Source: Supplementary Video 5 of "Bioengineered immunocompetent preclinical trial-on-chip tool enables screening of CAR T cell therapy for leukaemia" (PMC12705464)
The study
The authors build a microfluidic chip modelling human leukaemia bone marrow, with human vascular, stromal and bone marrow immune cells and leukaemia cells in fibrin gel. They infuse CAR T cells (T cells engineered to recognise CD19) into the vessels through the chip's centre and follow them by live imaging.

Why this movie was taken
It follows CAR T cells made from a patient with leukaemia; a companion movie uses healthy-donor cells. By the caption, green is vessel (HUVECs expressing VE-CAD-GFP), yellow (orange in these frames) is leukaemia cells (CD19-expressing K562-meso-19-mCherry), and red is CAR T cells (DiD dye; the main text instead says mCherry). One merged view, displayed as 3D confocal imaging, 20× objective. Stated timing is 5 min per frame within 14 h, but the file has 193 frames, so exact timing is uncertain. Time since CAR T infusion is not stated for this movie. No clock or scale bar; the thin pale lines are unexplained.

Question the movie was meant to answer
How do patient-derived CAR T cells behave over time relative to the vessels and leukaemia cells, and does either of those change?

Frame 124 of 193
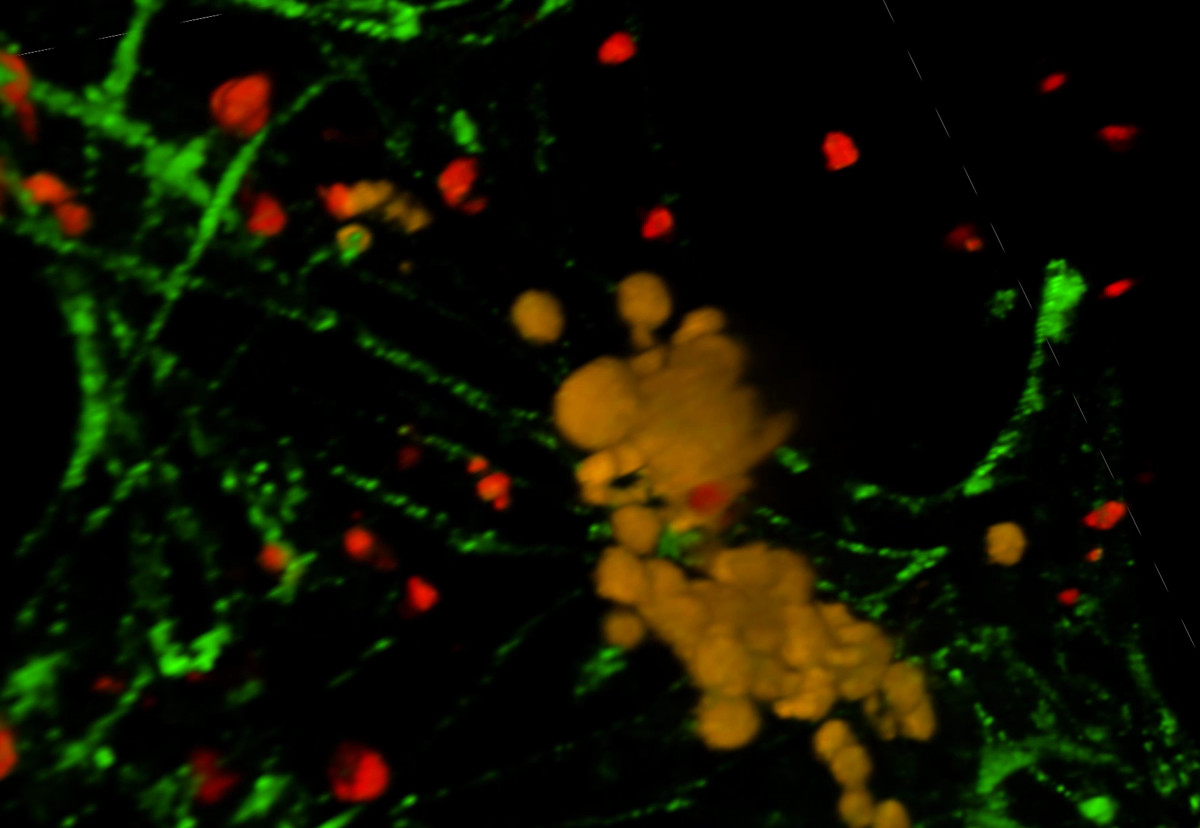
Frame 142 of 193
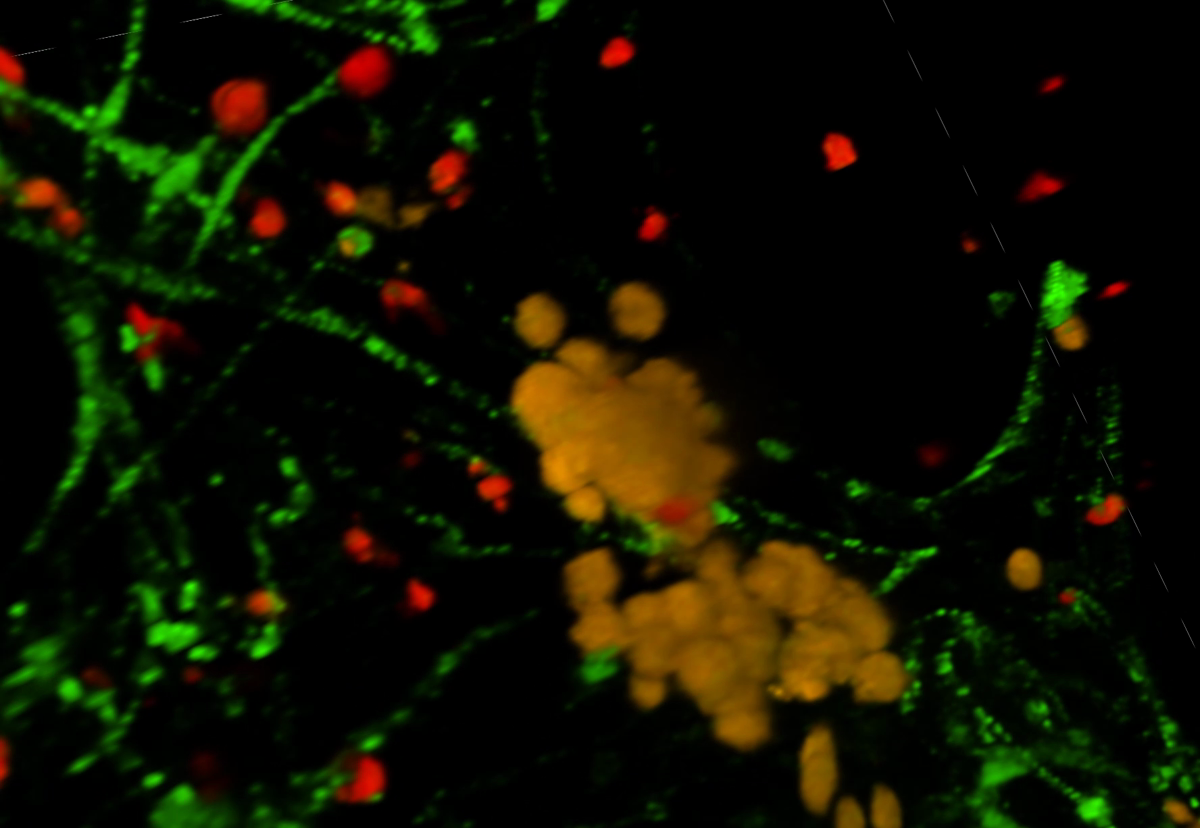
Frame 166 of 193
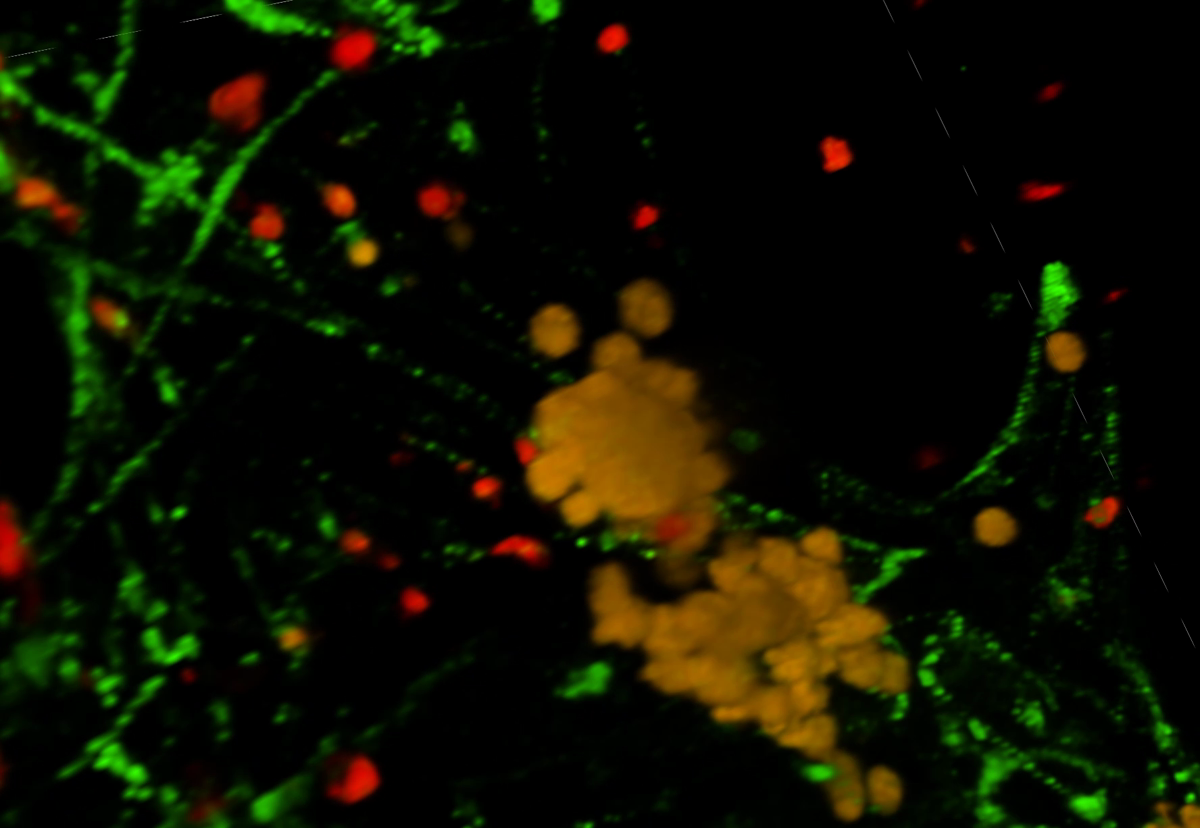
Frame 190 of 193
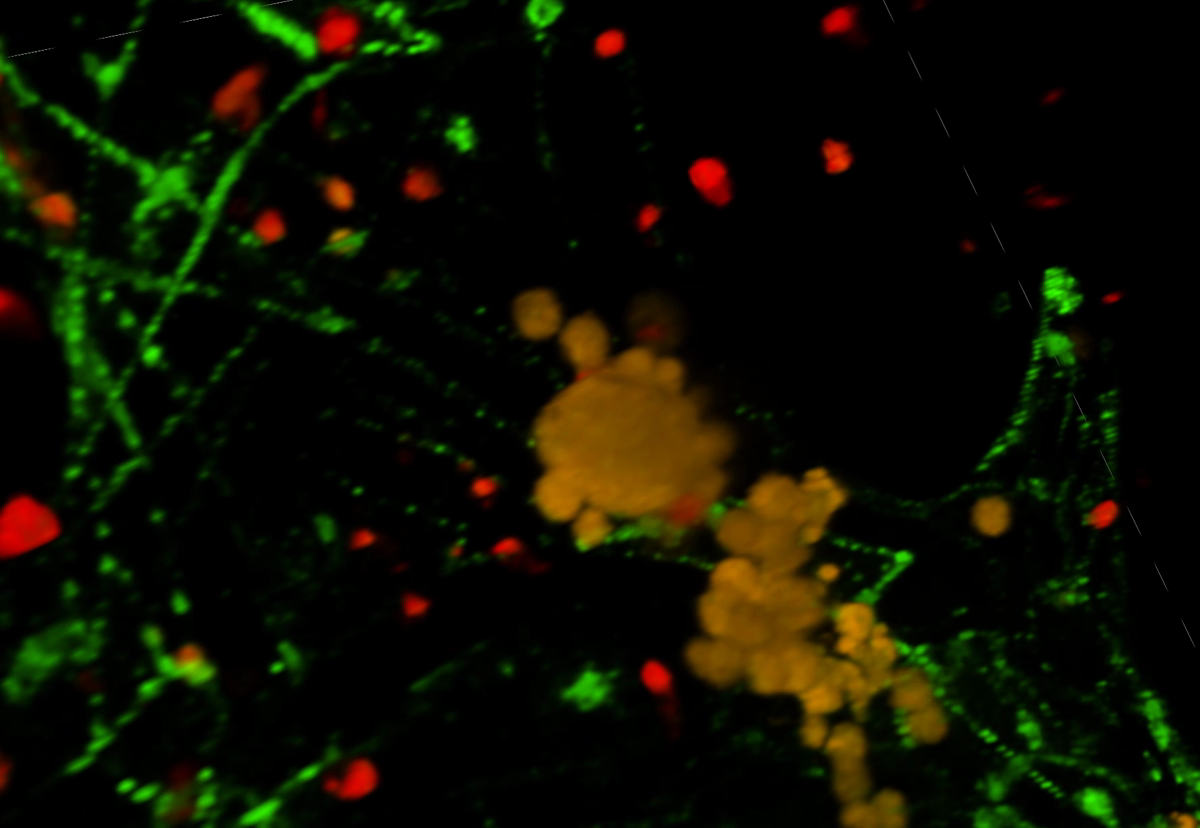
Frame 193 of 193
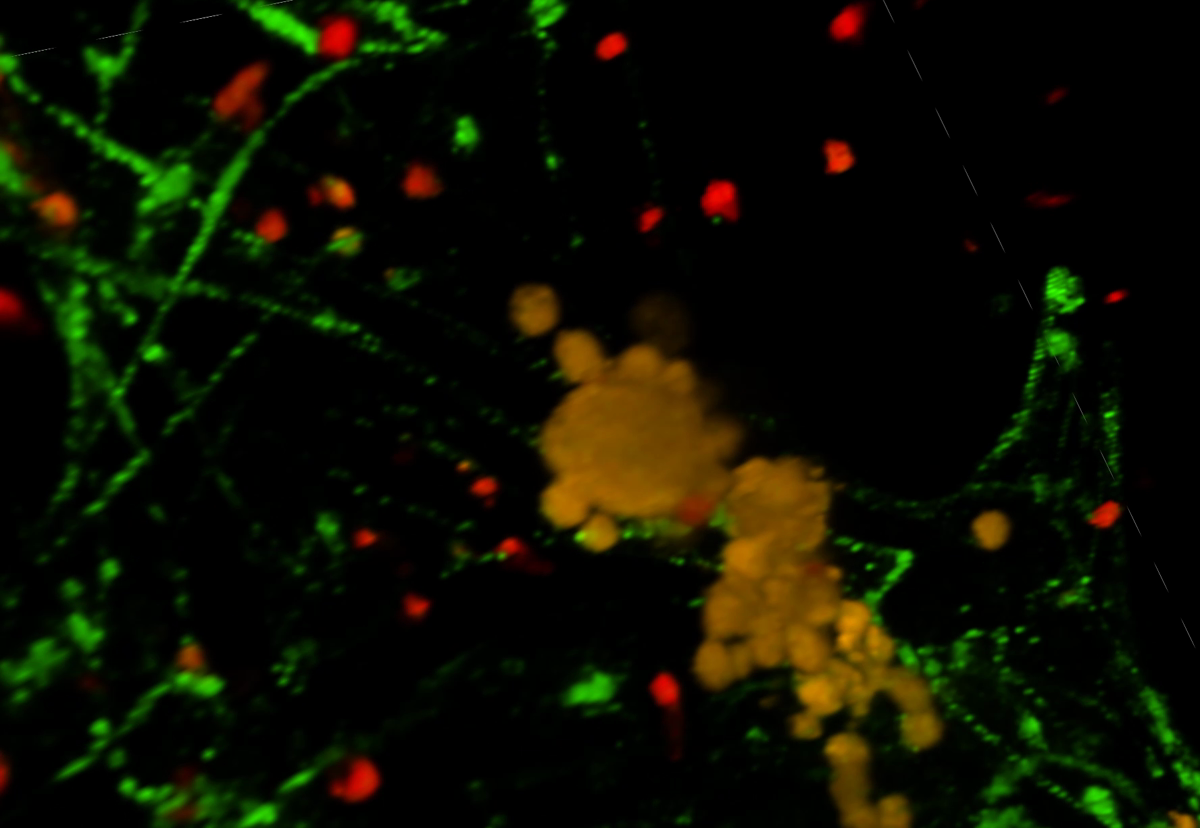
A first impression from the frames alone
Smooth giant leukaemia cell abruptly erupts into lobes but survives to the end with its mCherry. The giant keeps one round outline for over 110 frames. Within a few frames it throws out jagged and rounded protrusions, including one large sphere on the trunk-facing side. The jagged ones then draw in, leaving a stable ring of lobes for about 60 frames. An apoptotic cell would be expected to fragment and lose mCherry. Sudden onset followed by a stable lobed state fits failed multipolar division of a polyploid K562 cell, release of cortical tension, or a fused aggregate coming apart. The notes report a similar eruption in the companion movie without a visible CAR T cell, so this may be a property of giant K562 cells and could be mistaken for CAR T killing.

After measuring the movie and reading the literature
Giant leukaemia cells erupt into lobes, stay bright
In both confocal movies the one giant leukaemia cell stayed smooth for hours, then threw out lobes all over its surface within a frame or two and kept its red protein until filming ended; in one movie no CAR T cell could be seen touching it, and the cause, failed division or slow death, is untested.

Cause is untested. These movies have no chromatin, caspase or membrane reporter and no CAR T-free control, so the first reader's mechanisms cannot be decided. What is seen is firm.

The giant K562 cell is smooth to frame 118; at 119 spikes stand out on several sides, and by 123-126 it carries many lobes and one large sphere. Edge roughness jumps from 0.7 to 3.9 px in one frame, reaches 12.7 and never returns. Shape turnover peaks at 125-130 and is back at its earlier level by 156-170. In Video 4 the single giant does the same between 106 and 108, though its lobes keep moving. That is 2 of 2 giants.

Both keep their label. Here core red falls 13% over 73 frames, against about 9% in one undisturbed cell. A cell that fragments at about 101 loses nearly all its red by 180, so loss is detectable. Retention is not proof of life: a sealed apoptotic cell can hold mCherry for hours.

CAR T contact is present in this movie: one red cell overlaps the giant's lower edge throughout and a red speck lies on its left. It does not change at onset, and the first protrusions lie mainly elsewhere. In Video 4 no red cell touches the giant. So 1 of 2 erupts without visible contact; hidden cells and secreted factors remain possible.

Three ordinary-sized cells also split. Two became round again within 5-7 frames (88-94 and 153-160); one lost its signal. Of the two, one faded later. Splitting and rejoining is hard to explain by apoptosis and is what regressing multipolar cytokinesis could look like. But neither giant re-rounded, the red sum through the first split was too noisy to show that material is conserved, and no normal division was identified. The link from small cells to giants is inference.

I put failed multipolar division at 50%, sealed death blebbing at 28%, CAR T killing at 10%, and cortical or imaging stress at 10%.

The source paper cites both movies for killing; nothing I found in its text, four figures or supplementary captions describes this event. Giant K562 cells with budding and bursting are known (PMC9046281). What is left as new is the timing, the lasting bright lobed state in a CAR T setting, and two reversible splits: a caution against scoring death from shape. Chromatin and caspase reporters with and without CAR T cells would decide it.

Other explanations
1. Apoptotic or mitotic-catastrophe blebbing with the membrane still sealed, about 28%. For: surface-wide blebbing then a quiet lobed shape is classic; 0 of 2 giants re-rounded; sealed dying cells can keep mCherry for hours (established knowledge); a cell that had split later faded; total orange area in Video 4 falls from 33,607 to 24,149 px between frames 60 and 181. Against: label kept for over 70 frames in 2 of 2 giants; 2 of 3 small splits reversed; lobes keep moving in the Video 4 giant.
2. CAR T killing, direct or by secreted factors, about 10%, overlapping with 1. For: 1 of 2 giants has an apposed CAR T cell throughout plus a red speck on the left side, where lobes also form. Against: nothing new arrives at onset, first protrusions lie mainly away from the large CAR T cell, and the other giant has no visible contact. Cells hidden in depth and secreted factors are not excluded.
3. Cortical rupture or imaging or osmotic stress without mitosis, about 10%. For: late onset in both movies (119 of 193; 107-108 of 181). Against: neighbours do not lobe at that moment.
4. Fused or packed aggregate coming apart, under 5%. Against: smooth sphere with no internal outlines; most mass stays as one core.
5. Rendering, drift or segmentation artefact, under 2%.

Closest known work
Nearest, opened: PMC9046281: giant polyploid K562 cells, more frequent with SF3B1 K700E but also in wild type; time-lapse every 30-60 min; budding of small daughters, 'budding or bursting' shapes, finger-like projections and fusion. Same: cell line, giant size, budding or bursting. Left as new: eruption timed to 1-2 frames, the lobed state then held with its label for over 70 frames, the setting with CAR T cells, and reversible splitting of 2 ordinary-sized cells. Its Supplementary Fig. S6 (budding and bursting) was not seen and could narrow this further. Opened by search words only: PMC9957731, ovarian giant cells, multipolar endomitosis without cytokinesis, followed with nuclear markers; PMC6721694, heat-stressed cancer cells with cytokinesis failure, fusion and multipolar division. Abstracts only: PMC4891019, PMC2289843, PMC11394378, PMC11090133. Searches for CAR T or NK killing of giant or blebbing K562 cells returned no match.

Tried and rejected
Splice, drift or rendering jump at onset: rejected. Swollen, diluted dying cell: not favoured, since the giant was not dimmer than small cells before onset (about 140 against 115-122), but display values do not measure concentration. Arrival of the visible CAR T cell as trigger: rejected, it was there from frame 1. Conservation of red through the small-cell split: attempted, too noisy to use because masks merge with the giant. Normal divisions in Video 4: looked for, inconclusive. First automatic size track locked on to the clump and was replaced by a seeded track; a check crashed. In Video 4, roughness before about frame 30 is inflated by contact with the clump, so frames 31-106 are the baseline. A fine-step count of splits in all isolated cells of both movies was not run, so no rate is claimed.

